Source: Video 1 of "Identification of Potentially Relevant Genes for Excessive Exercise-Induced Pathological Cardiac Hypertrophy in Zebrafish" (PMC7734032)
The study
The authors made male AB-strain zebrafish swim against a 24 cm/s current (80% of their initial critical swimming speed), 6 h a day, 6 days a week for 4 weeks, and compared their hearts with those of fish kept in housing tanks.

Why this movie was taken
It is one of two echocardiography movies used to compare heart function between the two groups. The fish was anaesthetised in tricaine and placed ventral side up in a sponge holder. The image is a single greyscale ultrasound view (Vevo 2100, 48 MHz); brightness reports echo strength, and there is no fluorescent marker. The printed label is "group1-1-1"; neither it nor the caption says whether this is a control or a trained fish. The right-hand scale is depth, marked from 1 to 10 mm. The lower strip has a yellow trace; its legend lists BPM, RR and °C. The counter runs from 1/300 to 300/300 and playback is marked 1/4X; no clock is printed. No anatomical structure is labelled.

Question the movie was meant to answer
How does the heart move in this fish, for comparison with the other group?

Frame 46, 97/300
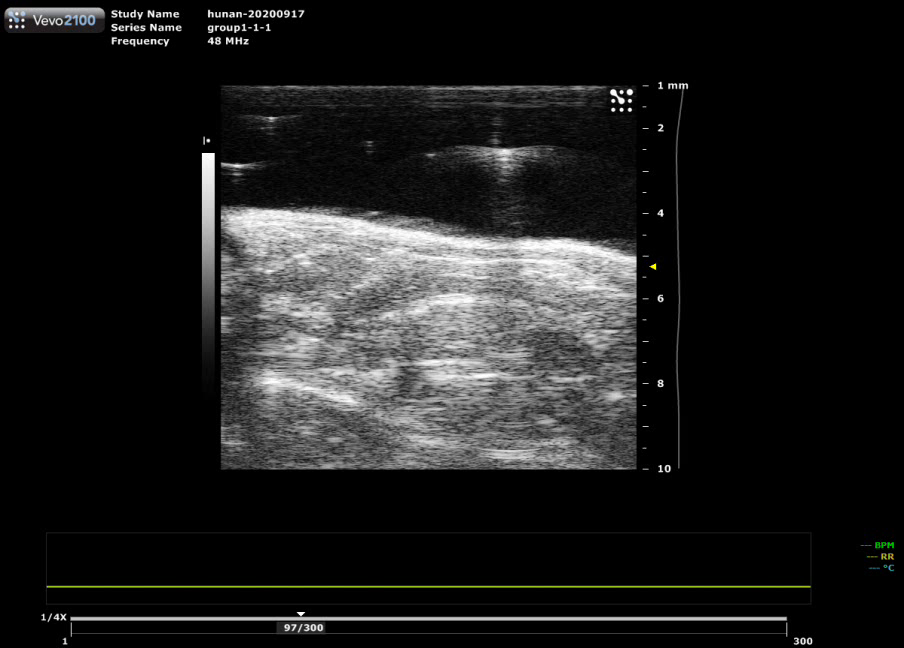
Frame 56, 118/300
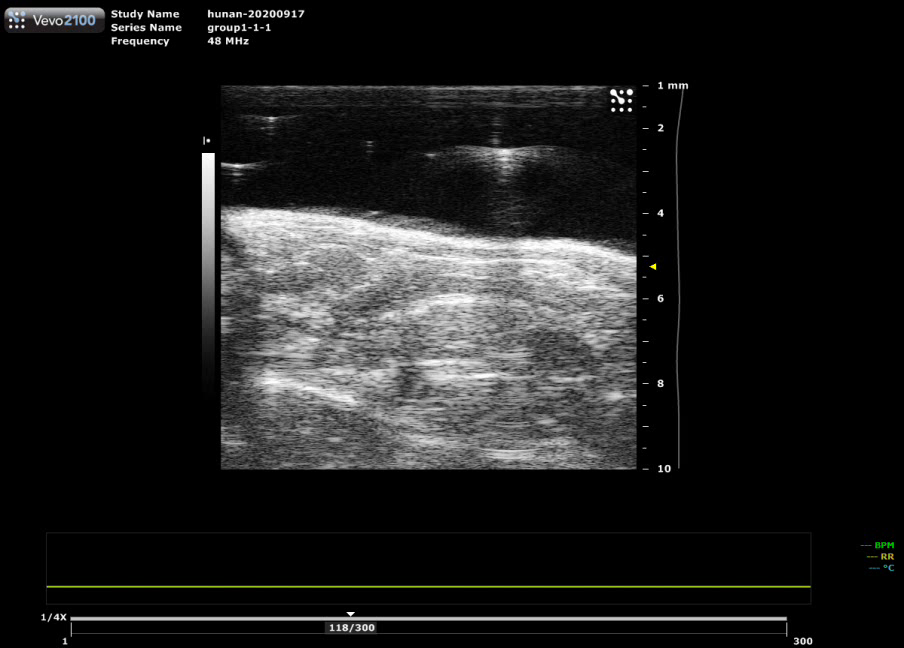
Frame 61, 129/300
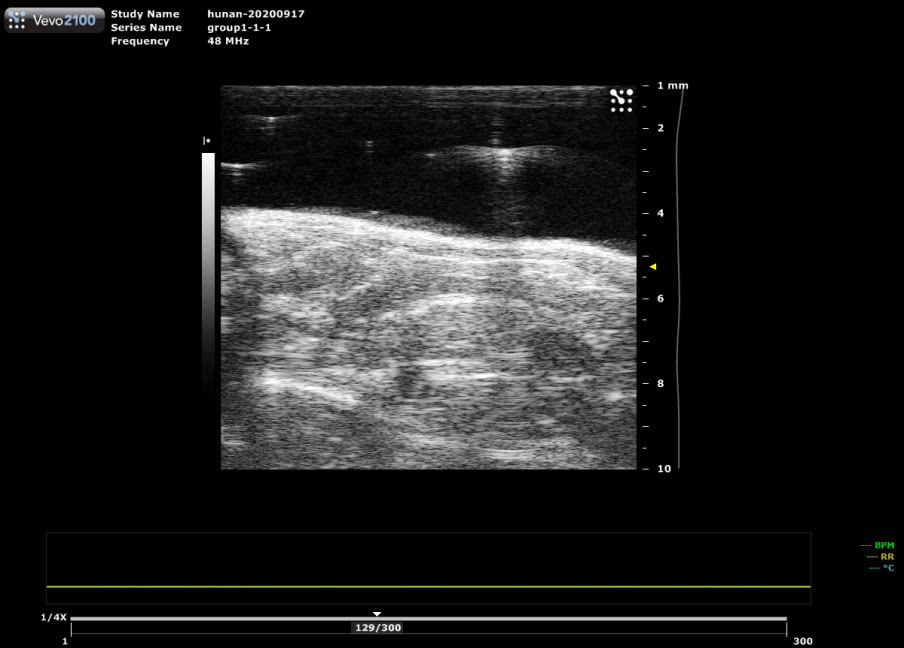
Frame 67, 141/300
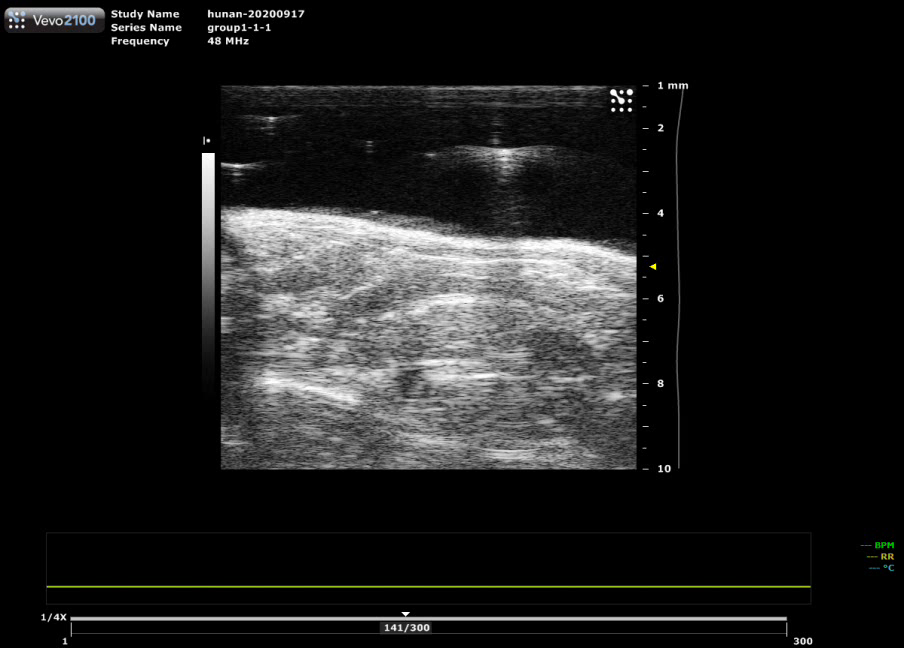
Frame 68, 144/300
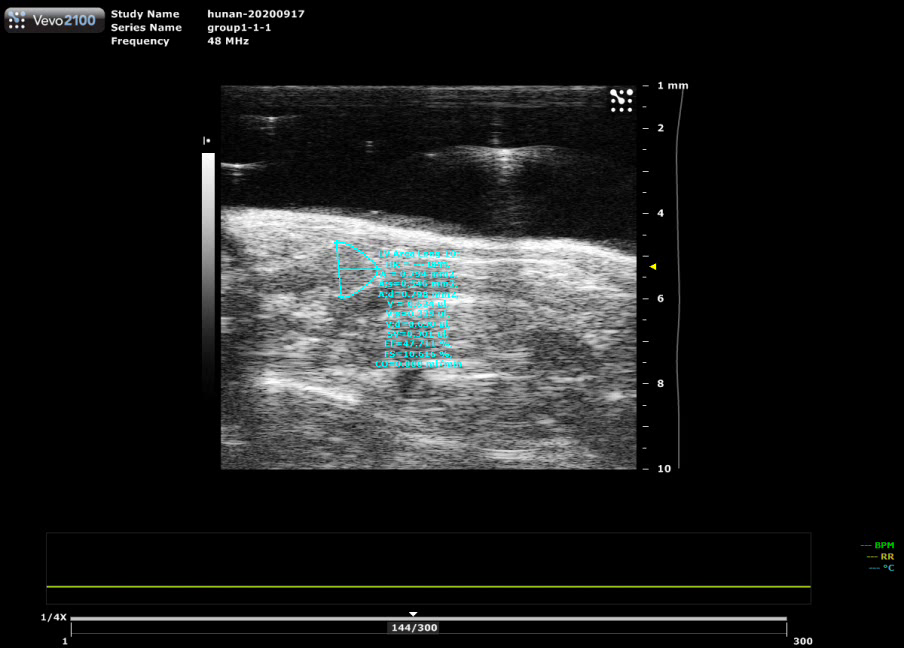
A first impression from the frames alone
The chamber's interior echo pattern seems to return after a full beat, so the 'lumen' may be trabecular muscle and not free blood. Seen: the fine internal echoes almost freeze in each pause, change quickly during filling and ejection, and come back to a similar arrangement in the next pause. Established: echogenic blood renews its scatterers with each beat, so its speckle should not recur, whereas a trabecular meshwork returning to the same position can restore its speckle. Inference: much of the traced area may be spongy myocardium with blood between the trabeculae. An area-based ejection fraction would then measure deformation of a muscle-blood composite and not the fraction of blood expelled. The same test could separate muscle from blood without labels in a zebrafish heart. Similarity was judged by eye, and text covers part of the second pause.

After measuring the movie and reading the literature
Fish heart echo texture partly returns each beat
In ultrasound movies of two zebrafish hearts, the fine echo texture inside the traced ventricle partly comes back one beat later, strongly near the wall and weakly along a central zone, which fits spongy muscle around a small blood channel but has not been checked against any marker of blood or muscle.

The test that would settle this finding cannot be run here: there is no contrast agent, Doppler, raw signal or known vessel to show what moving blood looks like. What follows is measured texture, with an inferred cause.

An adult zebrafish ventricle is a sponge of muscle strands around a narrow channel. The first reader thought that echo texture inside the chamber returned after each beat, and inferred that much of the outlined area was muscle.

The return is real at the contracted pause. I paired frames from different beats using only tissue outside the operator's outline, then compared texture 0.2-0.45 mm inside it. In 6 of 6 pause comparisons, three per fish in two fish, correlation was 0.42-0.56; frames at opposite phase averaged 0.03 and 0.12. Replacing the interior with unrelated-phase pixels dropped the score to 0.03-0.15, so the filter did not simply drag the wall inwards. In Video 1 the effect survives removal of everything stationary.

It is also partial. Correlation falls from 0.66-0.88 at the border to 0.33-0.51 at 0.3-0.45 mm, and a central low-return band appears in all six maps. In the filled state only 2 of 6 comparisons clearly recur. Two failures are poor phase matches, but two in Video 1 are not readily excused. The low-return band also changes fastest within a pause (earlier pairs), so it may mark motion in general. Its area varies nearly two-fold within a fish, which rules out comparing groups; I withdraw an apparent difference produced by badly matched pairs.

One detail of the original account changes. The pause is not a filled rest: the printed area has fallen from 0.786 to 0.546 mm2, the printed systolic value. Texture there belongs to an emptied ventricle, which favours muscle.

The best reading is a mixed area: a rim of muscle that returns, reaching deeper than the thin compact layer, and a core dominated by moving blood. Muscle moving out of plane could mimic the core, and ultrasound slice thickness could thicken the rim. The claim that the whole lumen is trabecular muscle is not supported.

The source paper plots ejection fraction without discussing this, though its sections show trabeculae around a slit-like lumen. The practical warning is already in print: PMC4274112 states that trabeculae prevent accurate inner-border tracing in zebrafish and outlines the outer edge. Only the beat-to-beat texture map was not found in ten searches. It is a modest extension of known speckle decorrelation, worth testing with contrast agent in the same plane.

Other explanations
1. Wall signal spread inwards. By the analysis filter: tested and rejected as main cause (0.03-0.15 versus 0.53 and 0.41). By beam width, slice thickness or reverberation that moves with the wall: not testable here; fits the depth gradient. 0.2.
2. Static clutter: opposite-phase mean 0.03-0.12 and Video 1 recurrence after mean subtraction speak against; Video 2's 0.12-0.15 floor shows a small static share. 0.05.
3. The low-recurrence core is muscle leaving the plane or deforming, not blood: a +/-2 pixel search did not restore it, but a single plane cannot exclude it. 0.25 for a substantial part of the core; compatible with a muscle rim.
4. Blood carrying a reproducible pattern or stagnant blood at the contracted pause: partly stagnant cells would still be mixed by intervening filling; established physics makes this unlikely. 0.05.
5. Duplicated or gated frames: recurrence is partial and frames differ. Under 0.03.

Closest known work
Nearest: PMC4274112 (opened in passages). It says the highly trabeculated myocardium prevents accurate endocardial tracing in zebrafish echo, and outlines the epicardial edge instead. Same: the traced area includes muscle. Left as new: only the beat-to-beat texture comparison and its rim-to-core gradient.
PMC4390243 (opened): speckle tracking of zebrafish wall; regions have individual speckle patterns; no muscle/blood map.
PMC6177000 (opened): border choice and inner-border variability affect zebrafish volumes.
PMC11192606 (opened): in human MRI, trabeculae counted as blood bias EF.
PMC6806172 (opened): envelope statistics in a zebrafish ventricle region and Doppler clutter filtering; no recurrence across beats.
PMC4701665 (opened): area-trace EF in zebrafish.
PMC6863465, PMC7509671, PMC11348193 and PMC10007061, abstracts only: blood flow from speckle decorrelation or clutter filtering; same physical basis, not across beats in a fish heart.

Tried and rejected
Rectangular boxes overstate recurrence because they include walls. Displacement search raises the opposite-phase floor to 0.21-0.35. Hand-picked Video 2 pairs were poorly matched in phase and understated recurrence, replaced by automatic pairing. An earlier suggestion that Video 2 has a larger low-recurrence zone (0.68-0.84 versus 0.26-0.34 mm2) is withdrawn: with matched pairs the ranges overlap. Brightness did not separate core from rim (139.6 versus 147.3). Water and deep tissue are high at all phases and serve only as static controls. No blood-negative control vessel was identified.

